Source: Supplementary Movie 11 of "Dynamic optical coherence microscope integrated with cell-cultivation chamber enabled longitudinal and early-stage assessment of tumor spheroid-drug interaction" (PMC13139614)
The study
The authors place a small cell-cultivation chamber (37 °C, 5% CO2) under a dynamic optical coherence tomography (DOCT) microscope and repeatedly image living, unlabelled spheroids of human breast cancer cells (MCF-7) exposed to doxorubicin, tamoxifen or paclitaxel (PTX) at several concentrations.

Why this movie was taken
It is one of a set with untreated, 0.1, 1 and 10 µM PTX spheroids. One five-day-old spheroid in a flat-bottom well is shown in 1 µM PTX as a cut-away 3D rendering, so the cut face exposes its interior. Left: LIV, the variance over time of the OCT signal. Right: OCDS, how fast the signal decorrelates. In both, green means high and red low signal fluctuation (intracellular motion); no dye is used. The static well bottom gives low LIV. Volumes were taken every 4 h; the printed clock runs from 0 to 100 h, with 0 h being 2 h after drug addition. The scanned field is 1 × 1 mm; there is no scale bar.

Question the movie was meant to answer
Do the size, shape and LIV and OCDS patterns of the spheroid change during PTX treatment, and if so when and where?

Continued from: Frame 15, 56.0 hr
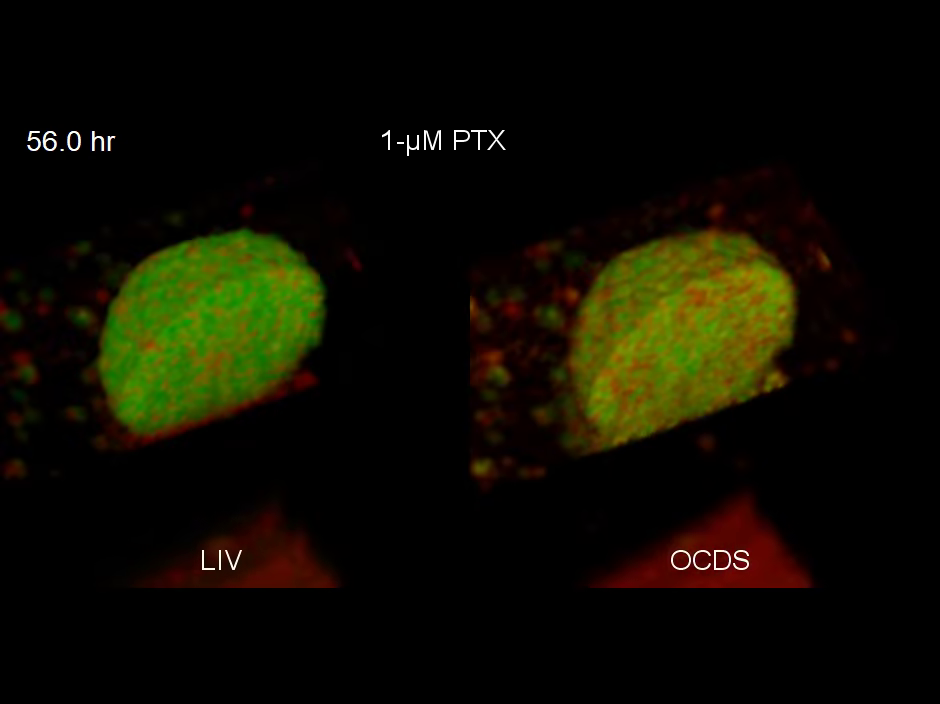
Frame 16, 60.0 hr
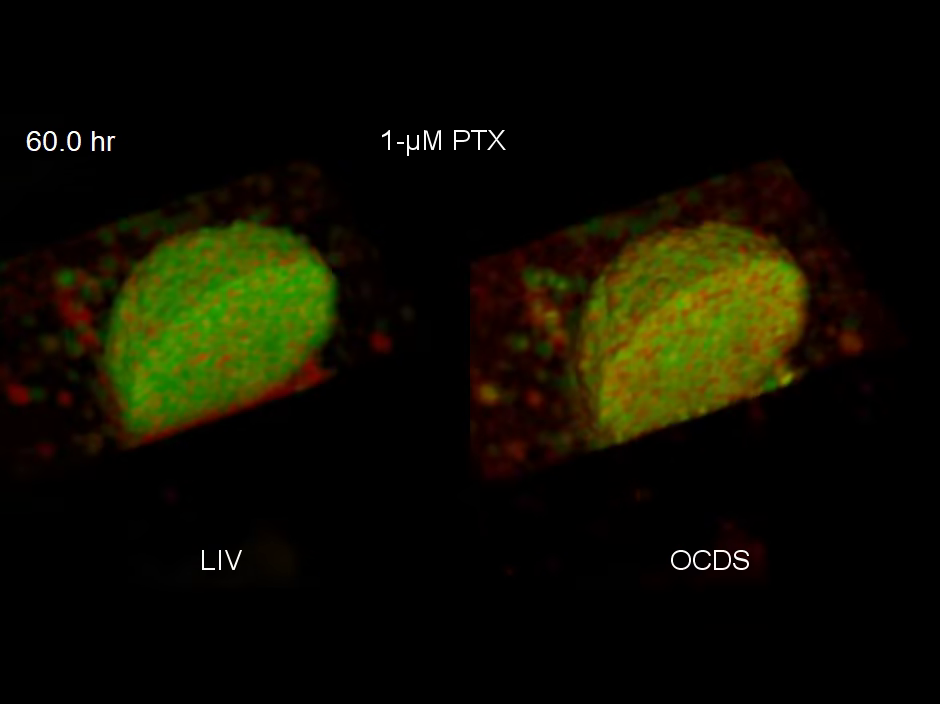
Sixty-two hours into paclitaxel, the outer layer is losing its smoothness while the spheroid as a whole stays cohesive and strongly motile. Its length has hardly changed since 44 h, whereas an untreated spheroid in the same study is still growing, so enlargement may be slowing as fewer cells complete division.

The surface is more pitted, and low-LIV spots now cover almost a quarter of it, as if outer cells were losing strength of motion or loosening from their neighbours after stalled or failed mitosis. In OCDS the flank carries shallow grooves along the margin. Fine parallel lines of this kind were already present from about 20 h and occur on the untreated spheroid too, so steps between scan slices contribute; coarser, irregular pits are the better sign of loosening.

Across the cut face, low-LIV speckles are scattered rather than gathered into a core, as expected if individual cells are affected. OCDS still reads faster in the middle than toward the speckled margin.

The surrounding bodies look fewer now that the floor beside the spheroid shows again, which supports unmasking at 56 h. Some remain motile, including two with high OCDS at the base, perhaps loosened living cells, though no detachment is seen.

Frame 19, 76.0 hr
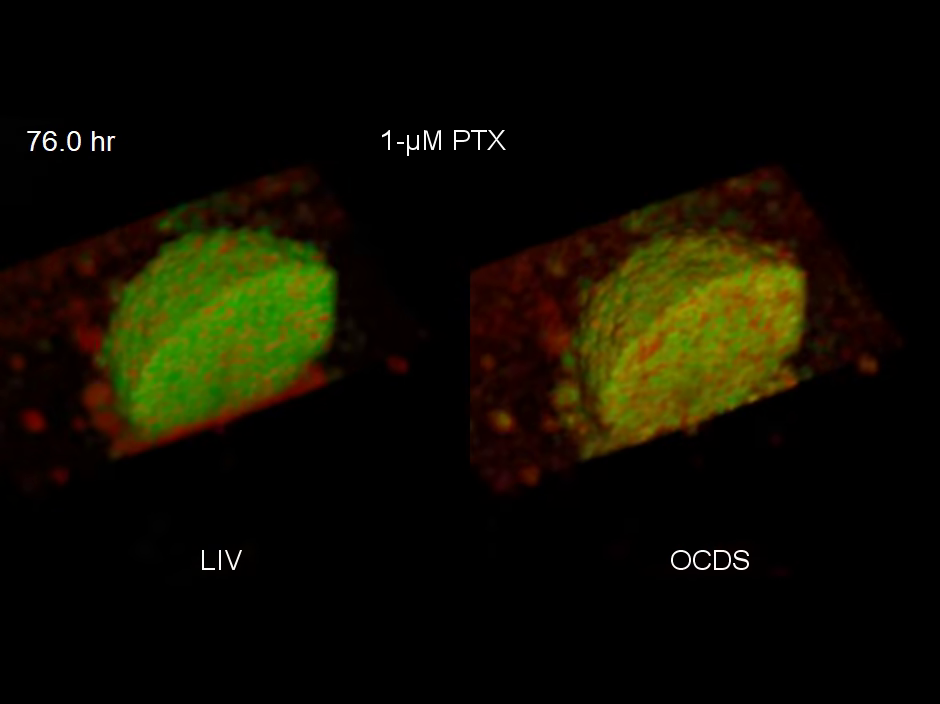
Seventy-eight hours into paclitaxel, the outer layer is losing its smooth, compact form, while cells inside keep strong motion. Surface grooves appeared again at 64, 72 and now 76 h, in LIV as well as OCDS at 64 h, and the margin has become bumpier and more angular, so shading alone does not explain the roughness well. Low-LIV spots now cover nearly a third of the visible surface, and a round low-LIV body sat on the flank at 64 and 72 h. An untreated spheroid in the same study stays smooth, with few such spots. Outer cells are probably rounding up, loosening or dying after prolonged or failed mitosis; MCF-7 cells arrested in metaphase form looser, less cohesive clusters in other work [PMC7847029].

Low-LIV bodies now cluster against the base, some with moderate OCDS. They may be shed, dying cells or fragments, but no detachment is seen and loose debris could have settled there. A few motile bodies remain along the upper margin.

LIV stays high across most of the cut face, with no expanding dead core. Low-OCDS spots gather along its upper margin, again pointing to slower outer cells. The face has the same length as at 60 h, so neither shrinkage nor growth is evident.

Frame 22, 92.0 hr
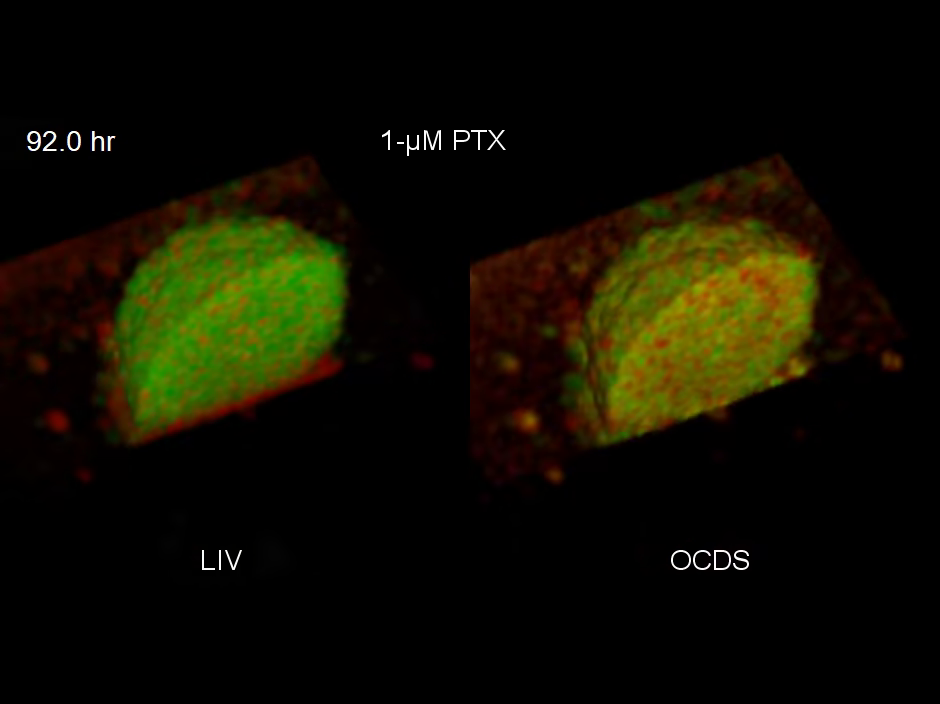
Ninety-four hours into paclitaxel, the spheroid's surface damage persists, while most cells inside keep strong motion and hold together. The margin was most ragged at 76–80 h, with small knobs of motile tissue standing out at 80 h, stayed angular at 84 h, and is now rounder. Protruding cells may have detached or settled back, but neither is seen, and section or signal variation could contribute. The flank grooves persist, as does a dark cleft in OCDS beside the cut edge near the base, already visible at 72 and 80 h, as if outer cells were separating from their neighbours after prolonged or failed mitosis.

The cut face is only slightly longer than at 76 h, so the tissue is barely growing. LIV stays high with scattered speckles and no dead core. OCDS has fallen in the middle of the face since 76 h and now nearly matches the already slow margin, with low spots dispersed across the face. Slowing is therefore no longer restricted to outer cells; drug effect and poor supply to the deep tissue could both contribute. The low-LIV cluster at the base looks reduced, perhaps through dispersal or a shifted scan volume.

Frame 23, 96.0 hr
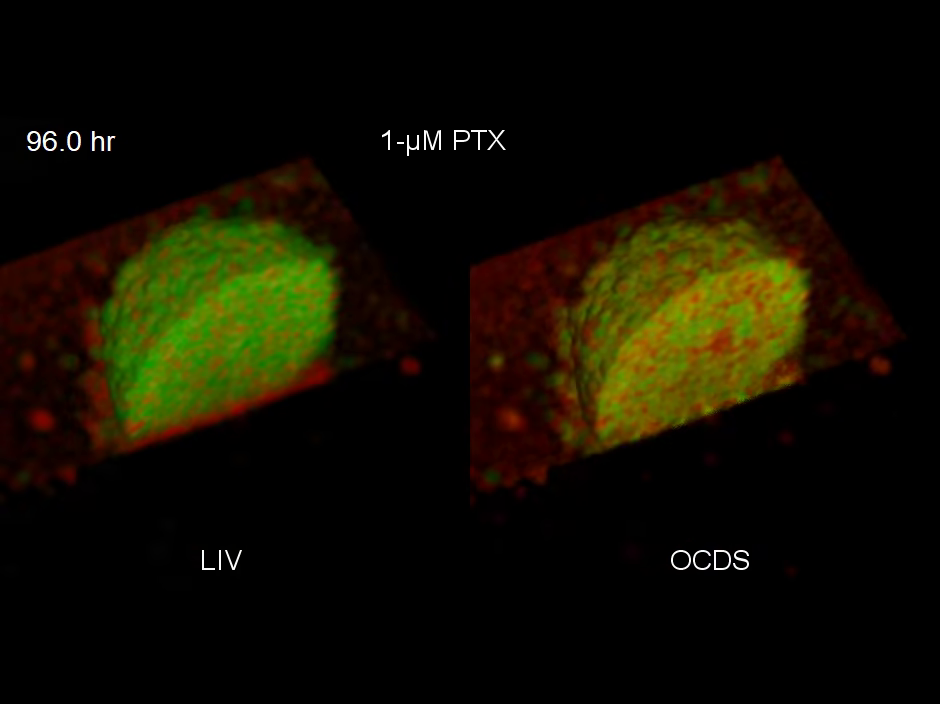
Ninety-eight hours into paclitaxel, outer cells still appear to have lost their tight packing, while the spheroid stays cohesive and strongly motile inside. The flank is finely furrowed in both LIV and OCDS, as it was at 64 and 84 h, and the cleft beside the cut edge persists in OCDS. Agreement between the measures favours real gaps between rounded or dying outer cells, probably after failed mitosis, although surface shading and steps between scan slices could still deepen them.

Deep inside, low-OCDS spots have gathered into a small cluster near the middle of the cut face, but LIV there remains largely high. This need not be the drug: by 92 h an untreated spheroid in the same study has a larger low-OCDS core, also with high LIV. The poorly supplied centre is the likelier cause. High LIV does not exclude death there: in earlier work on paclitaxel-treated MCF-7 spheroids, low OCDS matched dye-marked dead cells better than LIV did [PMC10505213]. The spheroid and nearby bodies have shifted together, so a slightly different section could have exposed the cluster, and it needs to recur. The middle of the face is now no faster than its margin.

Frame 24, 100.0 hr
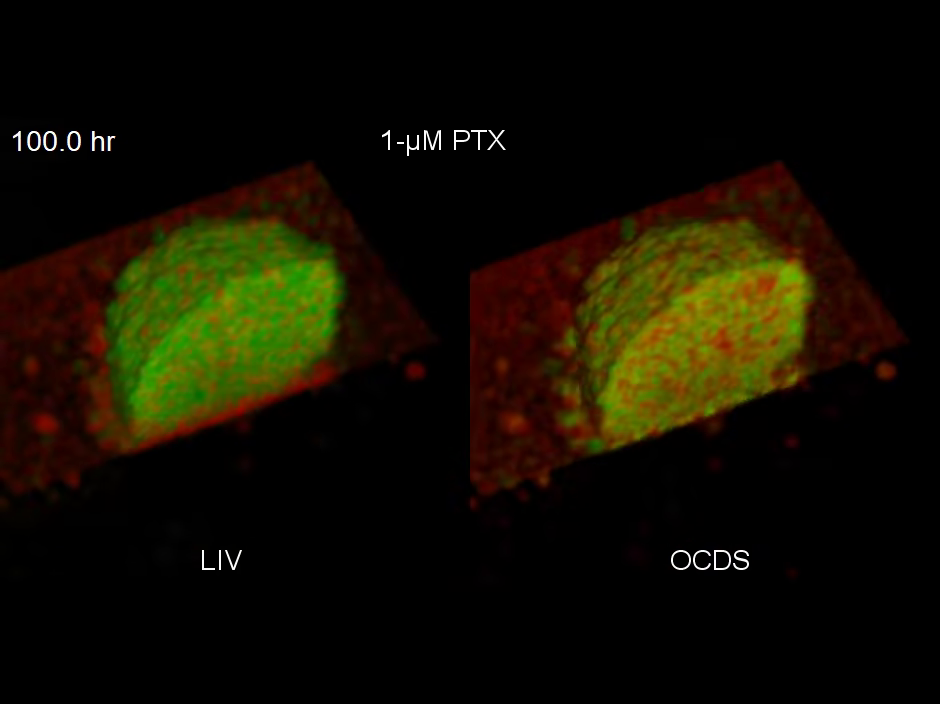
At 102 hours in paclitaxel, the spheroid ends the recording cohesive and strongly motile inside, with its outer layer still uneven. The furrows persist in LIV and OCDS, and the margin is bumpier, consistent with outer cells rounding up or loosening after failed mitosis. Some furrows run as fine parallel terraces, so steps between scan slices may exaggerate the gaps; the cleft beside the cut edge is also less sharply defined.

The low-OCDS cluster near the middle recurs, but looser, with further low spots toward the upper margin, while LIV there stays largely high. An untreated spheroid in the same study has a larger low-OCDS centre at this time, so this core probably reflects poor supply in ageing tissue more than the drug.

Motile bodies remain against the base, with no detachment seen. Overall, the cut face lengthened by about a quarter, nearly all before 44–52 h, and then almost stopped, whereas the untreated face lengthened by more than 40% and stayed smooth. Early slowing toward the margin, later loss of LIV there, surface roughening and stalled growth are therefore the likely paclitaxel effects. Whether the remaining cells survived arrest, slipped out of it or never divided cannot be read from motion alone.

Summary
An MCF-7 spheroid is a cohesive ball of cells fed by diffusion. Its intracellular traffic and membrane movement make scattered light fluctuate, in strength (LIV) and in speed (OCDS). Paclitaxel stabilises microtubules, so it should mainly harm cells entering mitosis.

At 0 h (2 h after drug addition) the spheroid was smooth and active throughout, except for a small quiet patch deep inside, which loosened and re-formed but was recognisable until 36 h. The spheroid grew as fast as an untreated one until about 44 h, its cut face lengthening by about 23%, and then almost stopped. OCDS fell first, from about 8–16 h, toward the margin while the middle held. From about 48–60 h the margin also lost LIV and low-LIV spots spread over the surface, from a few per cent to about a quarter or more by 60–76 h. By 60–76 h the surface was pitted, furrowed and angular, probably as outer cells rounded up, loosened or died, and this lasted to 100 h. Late low-OCDS spots near the middle were weaker than in the untreated spheroid.

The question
Yes, with one spheroid per condition. Size: growth to about 44–52 h, then a near-plateau (about +27% in face length by 100 h, against about +42% untreated); cropping and section position vary, so this is not a volume, and shrinkage is not seen. Shape: the surface is smooth at first, uneven from 44–52 h and furrowed with a bumpy margin from 60–76 h; the untreated and 0.1 µM spheroids keep a smooth outline, while 10 µM also roughens from about 44–52 h. OCDS: a fall toward the margin from the first day, strongest at 24–48 h and absent at 24 h without drug; the middle follows after about 72 h. LIV: at first higher near the margin than in the middle, as in the untreated spheroid; that difference is lost by 52 h, while most of the cut face stays high. The low-OCDS cluster near the middle at 96 and 100 h also forms, larger, without drug. Margin slowing, surface change and stalled growth are thus the likely drug effects.

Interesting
1. Growth stalls after roughly one to two cell cycles instead of at once. Cells may complete a division, or slip out of mitosis and enlarge, before the tissue stops. I am fairly sure of the plateau. Earlier endpoint work found falling volumes in 1 µM paclitaxel and growth without drug [PMC10505213], so spheroids may shrink later or differ in size or handling. Full-volume segmentation with phospho-histone H3 and DNA-content staining would test this.

2. Toward the margin, OCDS falls about a day before LIV. Stabilised microtubules may slow transport before cells lose strength of motion, arrest or die. Earlier work at three days in 1 µM saw concentric low, high and low OCDS zones, with dead cells at the periphery and centre [PMC10505213], which resembles the outer slowing here. Confidence is moderate. Labelled mitochondria and live caspase dyes, read region by region, could separate slower transport from death.

3. The early quiet patch gave way to scattered low-LIV spots instead of growing. Earlier work also reports central low-signal cores vanishing by six days in 1 and 10 µM paclitaxel [PMC10858208]. Its cells may have been cleared or displaced, but a shifted section is equally plausible. The later core is a different pattern, low in OCDS with LIV high, and is stronger untreated; less growth under drug may leave the centre better supplied. Confidence is low. Registered volumes with a hypoxia probe and membrane-integrity dyes could show the fate of those cells.

